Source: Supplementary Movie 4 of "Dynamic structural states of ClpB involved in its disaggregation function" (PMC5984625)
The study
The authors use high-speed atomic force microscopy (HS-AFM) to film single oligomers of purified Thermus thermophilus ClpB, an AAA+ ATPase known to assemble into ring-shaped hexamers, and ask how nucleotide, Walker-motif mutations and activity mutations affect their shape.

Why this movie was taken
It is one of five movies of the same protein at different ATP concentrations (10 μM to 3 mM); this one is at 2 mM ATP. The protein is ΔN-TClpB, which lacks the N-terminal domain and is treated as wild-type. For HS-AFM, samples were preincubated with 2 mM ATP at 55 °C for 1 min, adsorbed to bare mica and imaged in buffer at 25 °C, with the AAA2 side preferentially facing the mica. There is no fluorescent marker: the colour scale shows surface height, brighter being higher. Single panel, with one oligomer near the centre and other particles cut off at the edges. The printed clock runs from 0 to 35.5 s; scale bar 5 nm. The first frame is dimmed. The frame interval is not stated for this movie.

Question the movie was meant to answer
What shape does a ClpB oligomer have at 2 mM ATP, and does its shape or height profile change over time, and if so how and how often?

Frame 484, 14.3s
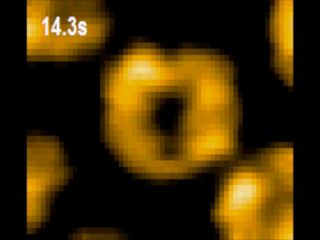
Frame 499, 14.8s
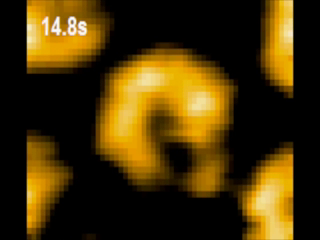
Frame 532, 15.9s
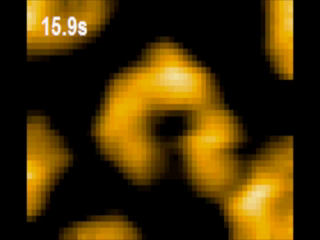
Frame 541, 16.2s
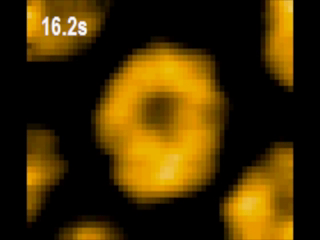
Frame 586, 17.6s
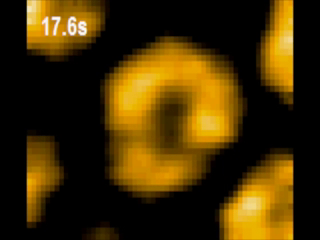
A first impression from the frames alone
The ring opens mainly at the same place in both bursts, as if it kept one weak seam. Seen: the wall fails mainly on the same neighbour-facing side in the 14.4-16.1 s and 28.7-33.4 s bursts, and a shallower drop appears there at 17.6 s, although about 12 s of mostly closed ring separates the bursts. Some openings occur elsewhere (20.2, 21.6-21.8, 33 s). Established: substrate-bound AAA+ disaggregases form spirals with a seam, and hydrolysis models usually move the seam from subunit to subunit. Inference: one interface may stay weakest across many expected turnovers, through a damaged subunit, lasting asymmetry or surface pinning. A fixed seam would be unexpected for a rotary scheme.

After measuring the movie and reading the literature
Ring reopens near one spot, but not only there
In this one film a ring-shaped protein-untangling machine breaks open in two main bursts about 12 seconds apart on nearly the same side, but it also opens at other places, and the film cannot show whether it keeps one lasting weak joint.

What cannot be tested comes first. Whether the same interface fails needs a tagged subunit, and whether contact matters needs isolated rings; neither exists here. The one statistical test available for this movie, clustering of bursts, is not significant.

ClpB is a six-subunit ring that pulls proteins out of aggregates. The first reader noticed that it seems to break on one side. That is seen: both main bursts (2 of 2) open there. In the first (14.4-16.1 s) the gap is at about 280 deg, near the bottom; in the second it is mainly at 285-303 deg. The offset is smaller than one subunit. Of 62 open images, 40 have their lowest point at 270-330 deg.

A lasting weak seam is not supported. The same ring also opens or dips at about 2, 70, 142, 189 and 211 deg, partly within the second burst. At 33.0 s the gap jumps to 190 deg while the tall segment stays near its place, so rotation is an unlikely cause there. Counted as bursts, clustering gives p = 0.16 or 0.49. When the ring is closed, its lowest wall lies at 270-330 deg in only 32 of 294 images, fewer than chance.

The 3 mM movie points partly the other way. Its ring has two favoured sites, near 200 and 255 deg (54 of 77 open images), and these are low in 83 of 167 closed images too. Burst clustering there is p = 0.02 or 0.35 by threshold. It also opens at 80 and 325-359 deg. Image pairs 15-25 s apart share a site more than chance in both movies (60% and 41%), though few bursts supply them. A slow bias is therefore not excluded in these two rings.

The simplest account is short memory: neighbouring open images share a site in 39 of 42 cases here, yet after long closure the next opening matches in 0 of 4. An outside influence also remains possible: 23 of 25 deep runs in the two movies fall in the image's lower half, and neighbour contact is commoner in bursts, though not just before them.

The paper already reports no clear rotary shift of the open site and suggests random action; a reviewer doubted the seam can be placed in closed rings. Abo1 rings open at random positions by the same method. What is left as new is a suggestive repeat of gap angle in two rings, with cause untested.

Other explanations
1. Surface pinning, neighbour contact or scan direction sets the side (about 20%).
FOR: 23 of 25 deep-cleft runs in Movies 4 and 5 lie in the lower half of the image (counted), only two molecules. Lower-right neighbour contact is 50% in burst 1 and 22% in burst 2 against 15% otherwise.
AGAINST: contact is not raised in the second before either burst (9% of 11 images, 10% of 10), a weak test. Movie 5 opens at the bottom or left without a comparable neighbour there. Gaps persist over successive images, unlike a one-line scan fault. Closed rings in Movie 4 have a flat angular profile (381-410). Movie 7 opens at the left or upper right. Not excluded.

2. Lasting weak interface or interfaces (about 15%).
FOR: near-equal angles about 12 s apart in Movie 4; Movie 5's two recurring sites, low also when closed (83 of 167), and tall segment fixed near 40 deg.
AGAINST: several interfaces fail in both rings; Movie 4's burst site is not low when closed (32 of 294); Movie 4 burst-level p = 0.16 or 0.49.

3. Ordered rotary seam motion (about 5%). No ordered march of gap angles is visible, but no formal test of order was run, and without substrate a translocation scheme is not tested.

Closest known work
- Nearest: PMC6917787, Abo1 HS-AFM (opened, passages read). Same measurement, which part of a single AAA+ ring opens over time; found random opening without ordered sequence. Differs: other protein, no fixed site reported. Left as new: only the suggestive repeat of gap angle in two ClpB rings.
- PMC5984625 (opened; source): same movies; no clear rotary shift; recurrence by angle not tested.
- PMC8376356 (opened, passages read): models from ClpB HS-AFM images; open forms separate along a seam, one weaker A-F contact assumed; static classes.
- PMC6987120, RavA (opened, passages read): seam constrained to two orientations inside a cage.
- PMC13640644, Hsp104 preprint (opened, abstract only): biased stochastic transitions at single interfaces.
- PMC12917000, ClpB smFRET (not opened; search abstract): stochastic translocation.

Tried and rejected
- Image-level clustering (R = 0.72 in Movie 4, 0.61 in Movie 5 at the deep cut): rejected, successive images are correlated.
- Run-level p-values (Movie 4: 0.003 deep, 0.16 at cut 220; Movie 5: 0.07 deep, 0.007 at cut 220): rejected for the same reason and for threshold dependence.
- Six-fold phase as rotation tracker: weak in Movie 4 (component 0.4-4.4, phase 11-55 deg); lobe positions (near 30, 85, 175, 230, 320-330) were looked at instead and cannot show a 60 deg hop.
- Neighbour contact as trigger: not raised before bursts, but only 10-11 images each.
- Movies 1-3 for opening angle: distorted rather than open; seam persistence only.
- Positive control: openings visible by eye at 1.1, 14.9, 21.7 and 33.1 s were all detected.
- Angle bursts and hand-picked bursts depend on my definitions.

